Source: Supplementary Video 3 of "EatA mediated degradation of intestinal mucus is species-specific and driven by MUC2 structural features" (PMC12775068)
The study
The authors study EatA, a serine protease secreted by enterotoxigenic Escherichia coli (ETEC), and the mucin MUC2, the main structural protein of intestinal mucus. They use recombinant proteins, structural modelling, and live imaging of mucus on mouse and human colon tissue.

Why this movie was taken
It is one of a set of ex vivo mucus measurements on wild-type mouse, transgenic mouse and human colon, with EatA or a control treatment. Here the distal colon comes from a MUC2+/Muc2-/- mouse, which makes human MUC2 and lacks mouse Muc2. The opened tissue lies flat in a perfusion chamber at 37 °C, with EatA (10 ng/mL) added on the apical side. Cyan: tissue, stained with the DNA dye Syto9. Red: 1 µm fluorescent beads added apically to mark the top of the mucus. The mucus itself is not stained. Single panel, confocal z-stacks seen from the side, tissue below and beads above. The printed clock runs from 0:00 to 19:53 (read as min:s), 20 frames. It is not stated whether the first frame precedes EatA addition. Scale bar 50 µm.

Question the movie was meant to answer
Where are the beads relative to the tissue surface over time with EatA present, and does this change?

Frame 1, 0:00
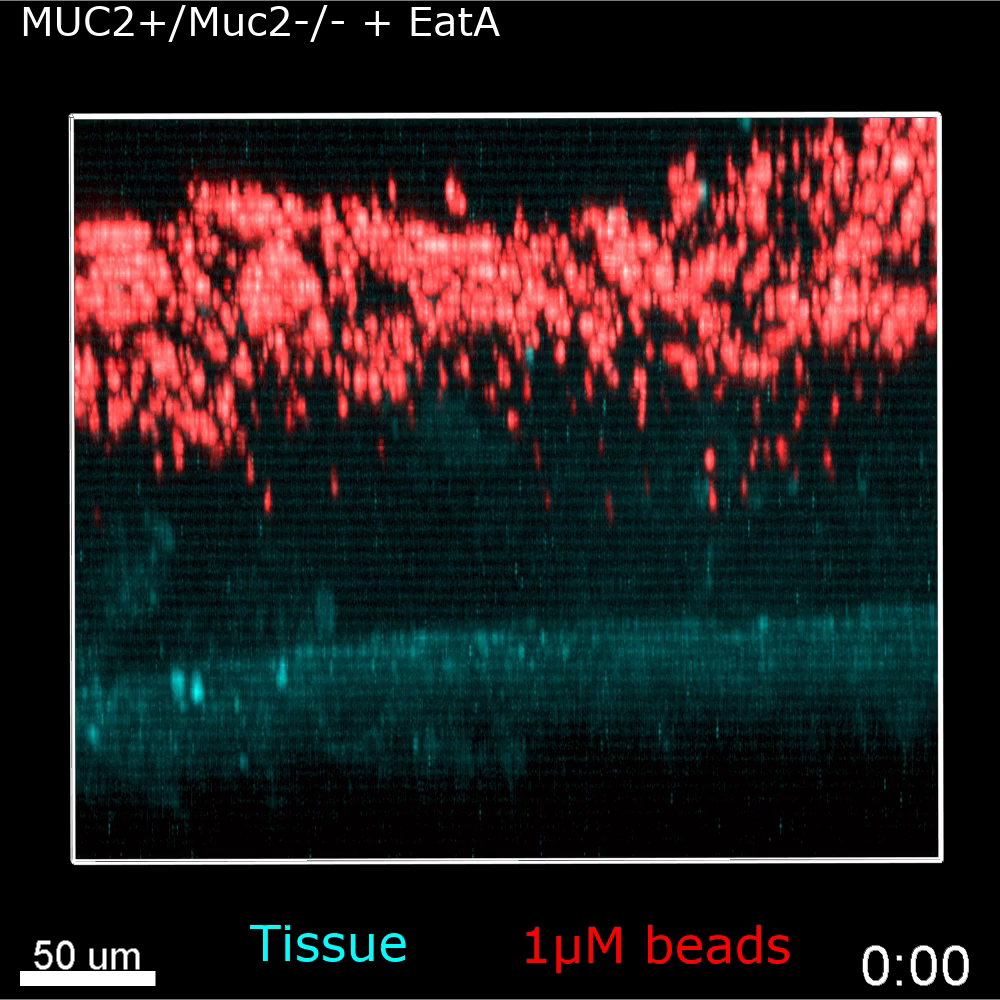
The human MUC2 made by this mouse's goblet cells is holding the beads well away from the colonic epithelium. Goblet cells secrete MUC2 as disulfide-linked polymers that expand into a hydrated net; in the distal colon, other work shows that the inner part of this gel stays attached to the epithelium and excludes bacteria-sized particles. With mouse Muc2 absent, the gel's main structural protein here must be the human form. The mucus is unstained, so it is read from the dark space between the Syto9-stained tissue and the beads, which are about as wide as a bacterium.

That space is now roughly 80–100 µm deep across most of the field, and the dense beads rest above it as a thick, uneven layer. A few single beads sit deeper, some about 45 µm from the tissue, so the upper gel is probably looser or uneven in places. Faint Syto9 signal within the gap may be shed cells or DNA caught in the mucus.

The experiment asks whether EatA, a secreted ETEC protease, can cut human MUC2 enough to open this net. If so, beads should sink toward the epithelium. The barrier is largely intact here, but this frame may not predate EatA, so it is a starting point rather than a certain untreated baseline.

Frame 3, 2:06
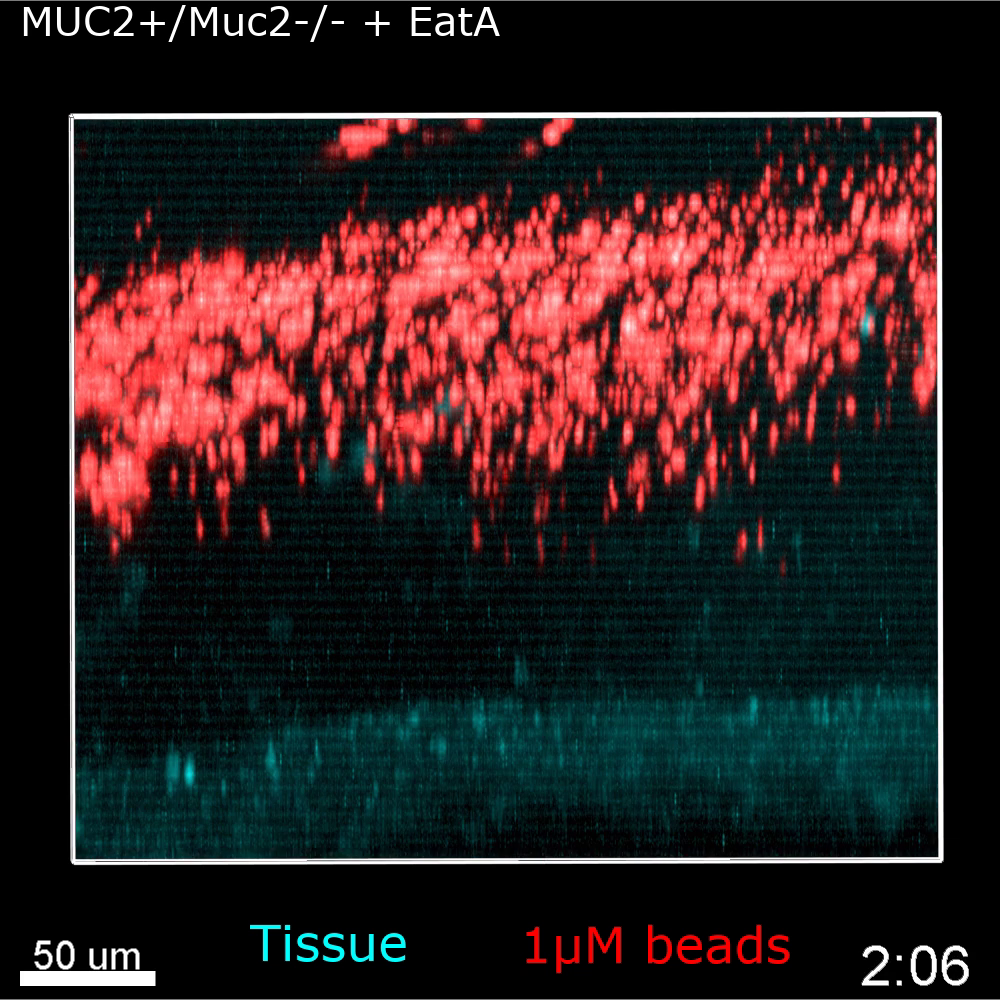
The human MUC2 gel still keeps the beads off the epithelium, with no sign yet that EatA has let them in. The epithelium sinks about 30 µm in the field, probably because the tissue relaxes or drifts in the chamber, and over most of it the lower edge of the dense beads sinks 25–30 µm too. That fall therefore isn't penetration. Over the higher side of the epithelium the beads sink only about 5–10 µm, so the gap there widens to roughly 115 µm; elsewhere it stays about 85–100 µm, and the deepest singles remain about 50 µm away.

The outer part is more mobile. Its upper edge falls less than the tissue, so beads do not simply ride on it, and they regroup from compact clumps into a more even, sloping layer, while the brightest Syto9-stained cells keep their positions along the tissue. The upper mucus is thus probably loose enough to shift over a more firmly held inner gel. Early cutting of MUC2 by EatA could loosen it, but perfusion flow or settling beads could do the same. Bead clusters now appear above the layer; they may be detached material or beads brought into view as the tissue dropped.

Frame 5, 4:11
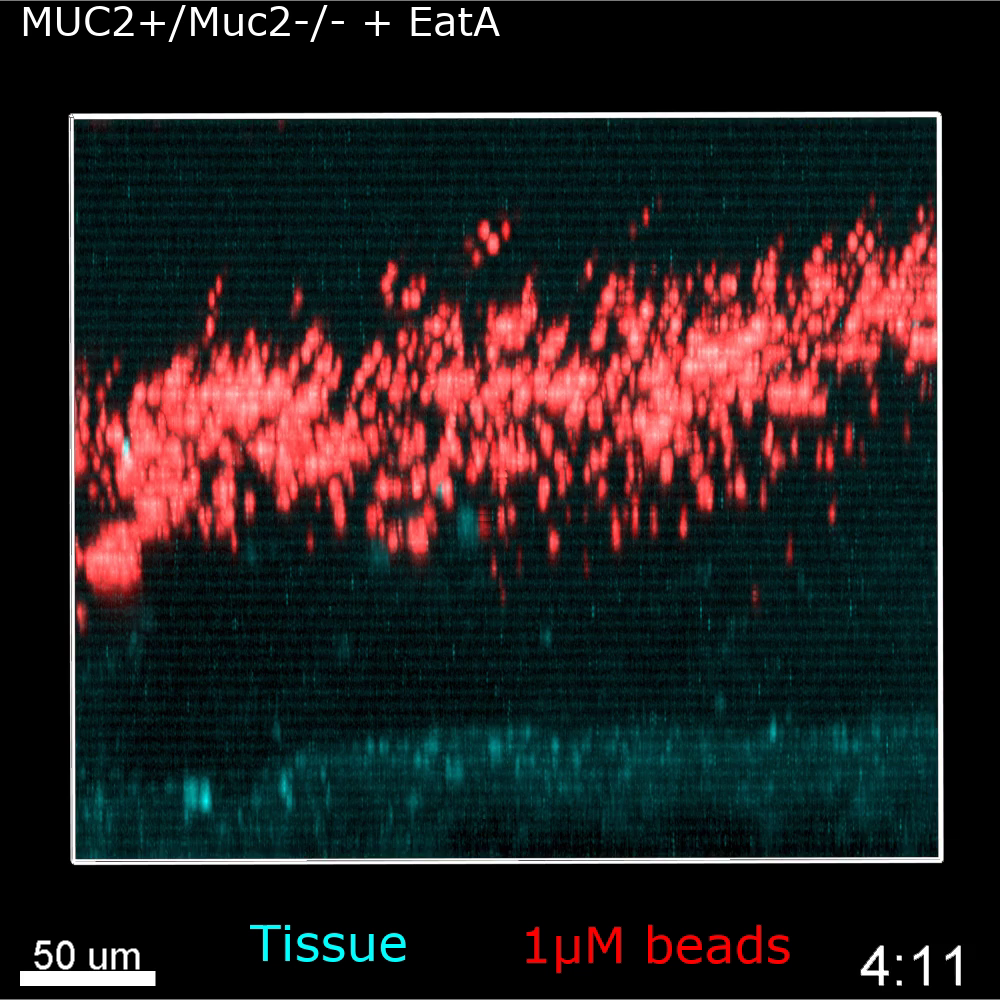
The outer mucus is now sinking and compacting faster than the epithelium drifts, but the human MUC2 barrier beneath has not opened. The tissue drops only about 10 µm, while the upper edge of the bead layer falls about 30 µm and the layer thins from roughly 85 to 65 µm. Tissue drift therefore no longer explains most of the movement.

The lower edge moves less. Across most of the field, the dense beads stay about 70–95 µm from the epithelium, over its higher side the gap even widens to more than 110 µm, and the deepest singles remain about 45–50 µm away. The exception is one compact clump over the lower part of the epithelium: it comes roughly 20 µm closer, almost all in the second minute, yet stays together as it descends. Its mucus support is probably yielding as a unit, rather than letting beads filter through one by one.

EatA cutting MUC2 could weaken the outer gel in this way, but bead settling or mucus collapse remains possible, and no bead reaches the epithelium.

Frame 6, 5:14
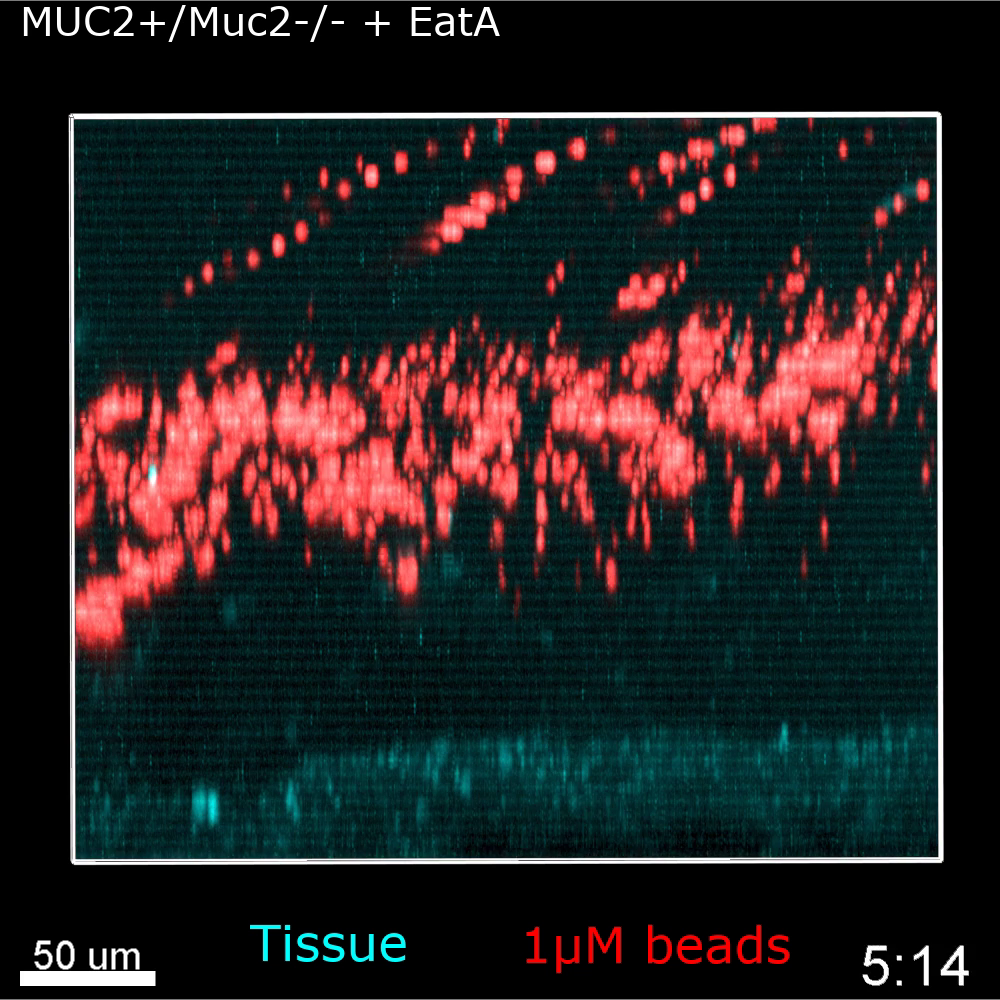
The human MUC2 gel keeps yielding from the outside in, but its inner part still holds the beads off the epithelium. The tissue sinks only about 4 µm, while the upper edge of the bead layer falls roughly 10–20 µm. The compact clump over the lower part of the epithelium moves another 10–15 µm closer, to about 55 µm. The deepest singles stay about 50 µm away, so compression or sinking of the support still fits better than beads filtering through the net.

Beads now also sit in parallel oblique rows far above the layer, some with Syto9-stained material. The near-regular steps suggest a few beads or clumps drifting sideways while the z-stack was taken, rather than mucus strands. They are probably loose in the fluid, which favours mobile material as the source of the earlier clusters. EatA may have freed them by cutting outer MUC2, but flow carrying unattached beads would look the same.

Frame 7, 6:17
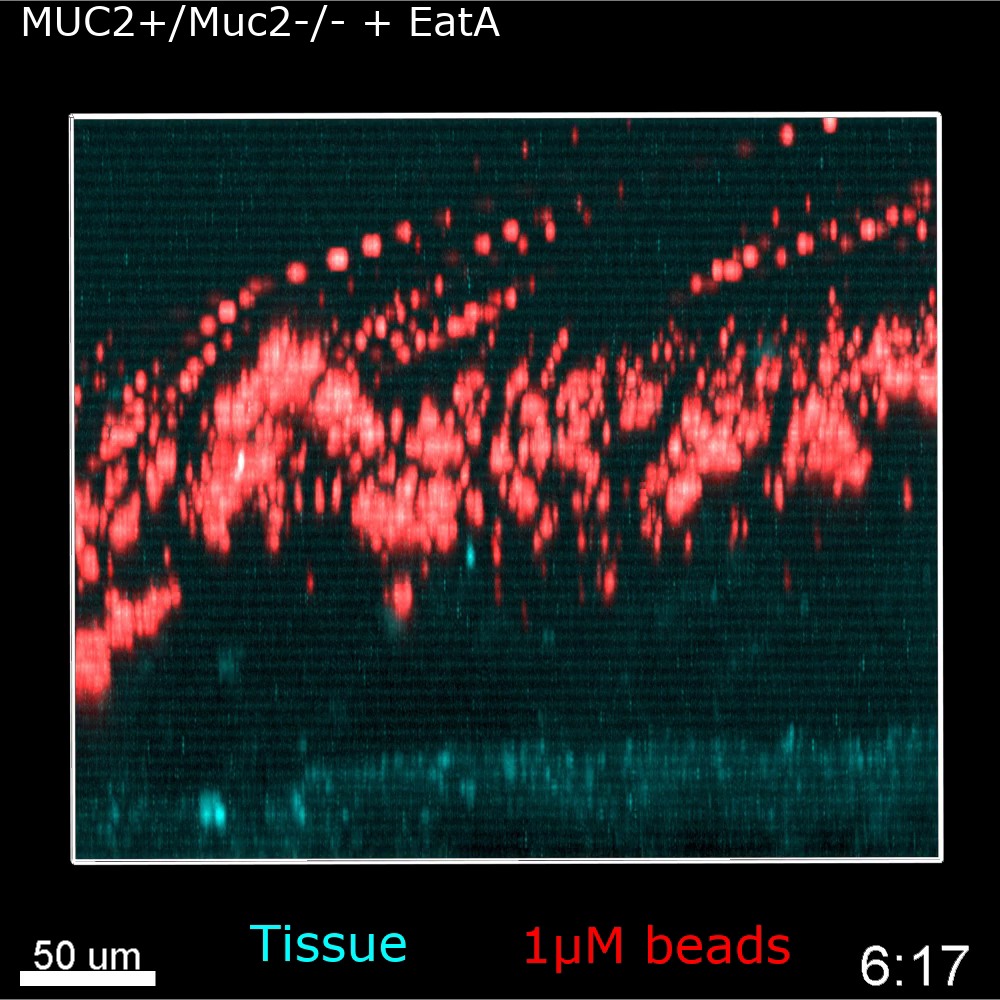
The outer part of the human MUC2 gel is probably shearing, while its inner part still keeps beads off most of the epithelium. A Syto9-stained particle, probably the same cell as before, moves about 30 µm sideways with the bead cluster around it, and that part of the layer heaps into an arch. The two prominent deep beads barely shift sideways over this minute, like the tissue, and stay about 50 µm above it, although one settles by about 7 µm.

The barrier thins most over the lower part of the epithelium. The tissue drops only about 2 µm, but the compact clump falls 20 µm, closing faster than in the minute before, to about 35 µm away. It also separates from the layer above while staying cohesive, so its support is still giving way as a unit.

EatA cutting MUC2 could weaken links between outer and inner gel, but flow could shear already loose mucus. The oblique rows of beads steepen near the layer, as expected if fluid slows there, which supports drifting.

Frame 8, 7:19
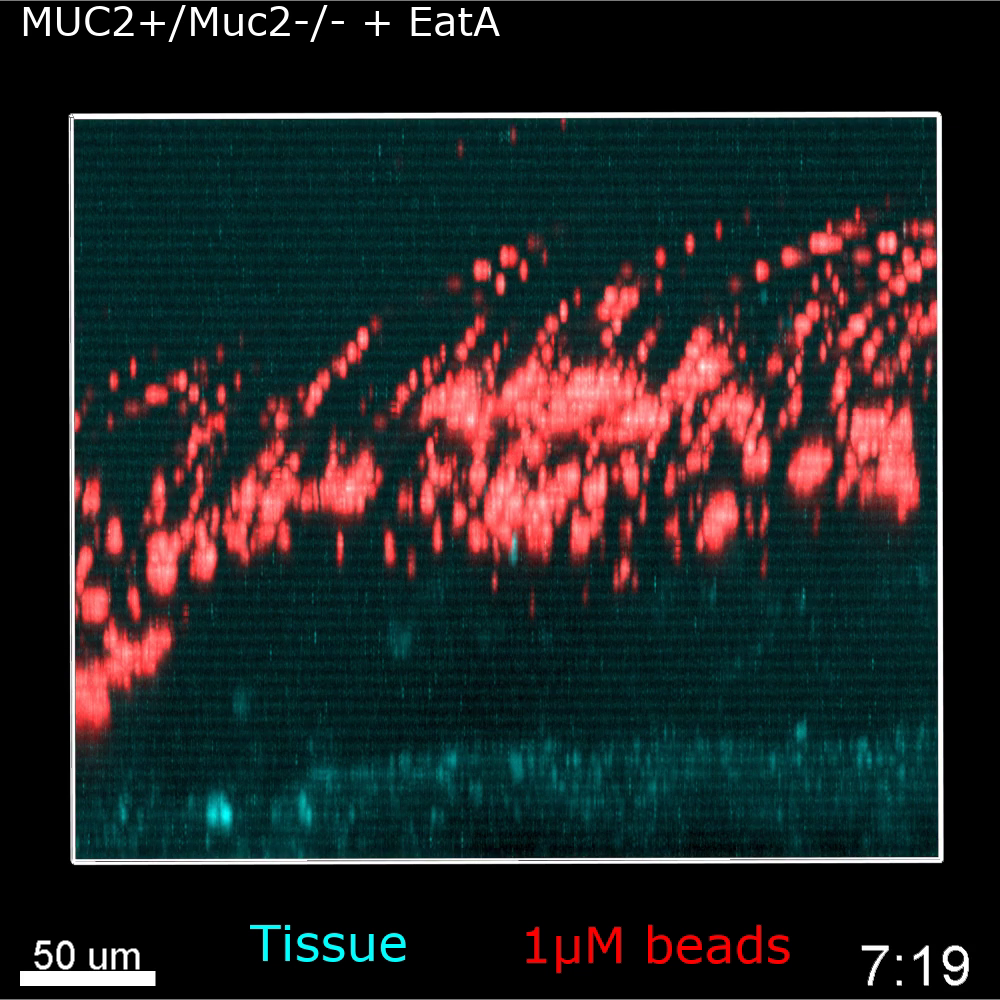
The human MUC2 gel is now giving way down to its inner part over the lower epithelium, while elsewhere it still holds the dense beads about 70–85 µm away. The tissue is nearly still, yet the compact clump sinks another 10 µm or so, to roughly 20–25 µm from the surface. Faint Syto9-stained material beneath the bead layer, nearby, drops about 15 µm too. Because this debris is not beads, its descent suggests that the mucus itself is compacting, though debris could also settle through loosened gel.

The outer gel keeps shearing: the arch is gone, its beads probably carried sideways. A Syto9-stained particle at the layer's lower edge moves about 15 µm the same way, but the clump hardly shifts laterally. One of the two prominent deep beads is no longer recognisable at its site, so beads even this deep in the gel are not firmly held. EatA cutting MUC2 links fits this loss of support, but flow or collapse remains possible, and no bead reaches the epithelium.

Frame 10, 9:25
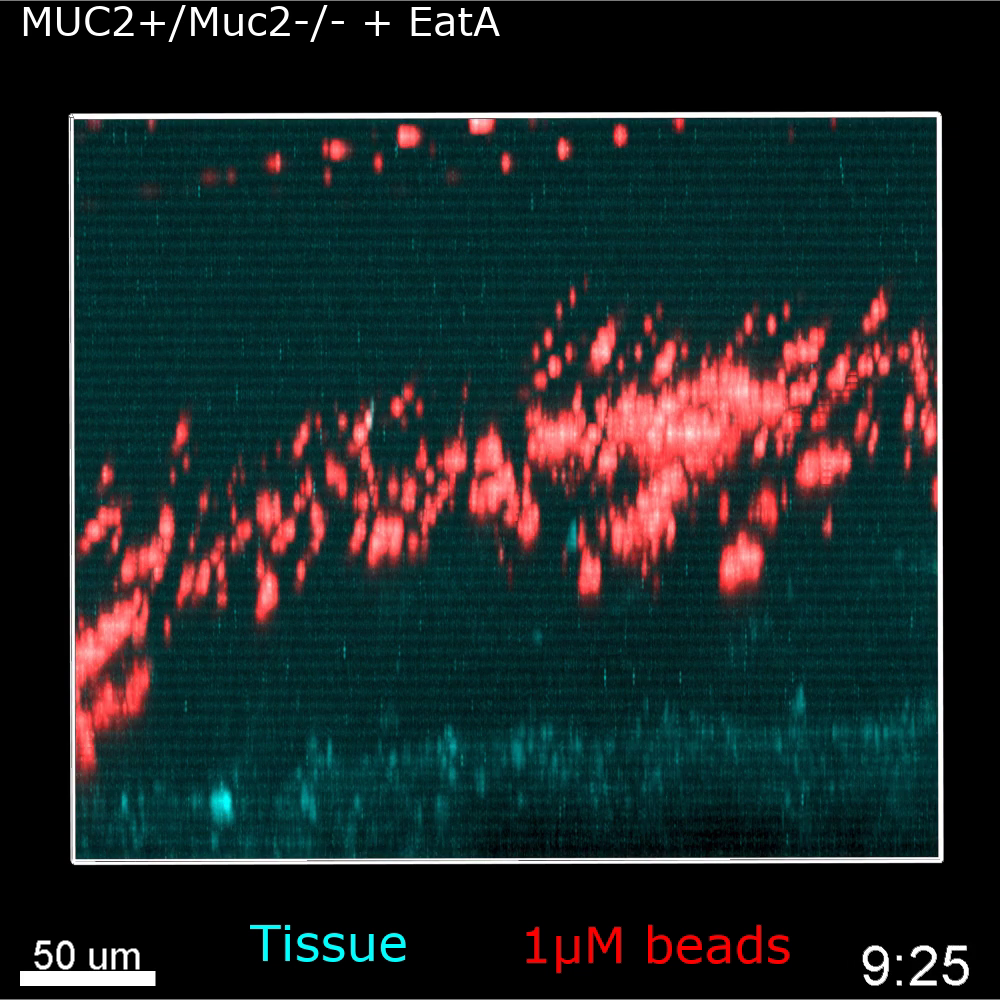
The loss of mucus support now extends beyond the lower epithelium, so the human MUC2 barrier is thinning across much of the field. One traceable compact clump in the main bead layer sinks about 15 µm while the epithelium below rises roughly 5–10 µm, cutting its distance from about 68 to 46 µm. Opposite movements rule out shared drift, although the tissue's rise explains part of the narrowing.

Over the lower epithelium, the leading clump keeps sinking by about 7 µm in each minute, to within roughly 5–10 µm of the faint tissue edge. Between it and the central part, the bead layer breaks into small separate groups. Syto9-stained debris in the gap also falls about 12 µm early on, again suggesting that the gel itself is compacting.

A Syto9-stained particle at the layer's underside moves about 20 µm sideways without sinking, so outer mucus still shears. Descent as clumps fits EatA cutting enough MUC2 links for the net to sag, but flow or settling remains possible; contact isn't clear.

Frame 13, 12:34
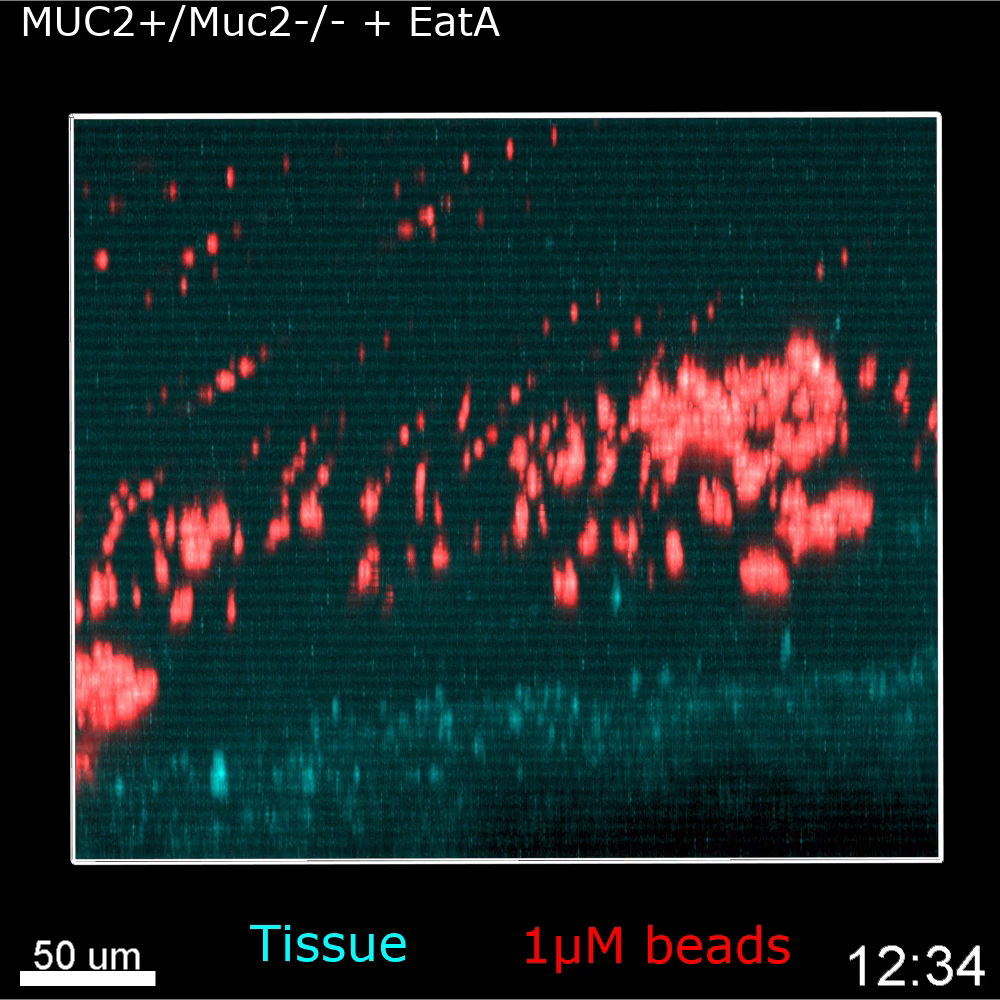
The human MUC2 gel no longer keeps its spacing when the epithelium moves. The tissue rises about 15 µm across most of the field and about 7 µm at its lower side, but the two deepest clumps over the central epithelium stay level or sink slightly, so their gaps shrink from about 47 to 30 µm. Early on, much of the bead layer sank with the tissue; now the intervening mucus gives way instead, although most of this narrowing is tissue rise.

The gel also shears close to its inner part. A bead aggregate just above one deep clump probably slides about 65–70 µm sideways, against about 10 µm for that clump. The Syto9-stained particle at the layer's underside now sinks about 20 µm, past a nearly stationary bead clump, so some material can settle separately. Beads thin out in mid-layer while loose ones stream above.

Over the lower epithelium, bead tips reach the height of the tissue edge, but this side projection cannot prove contact. EatA cutting MUC2 links would soften and loosen the net this way; flow could supply the sliding force.

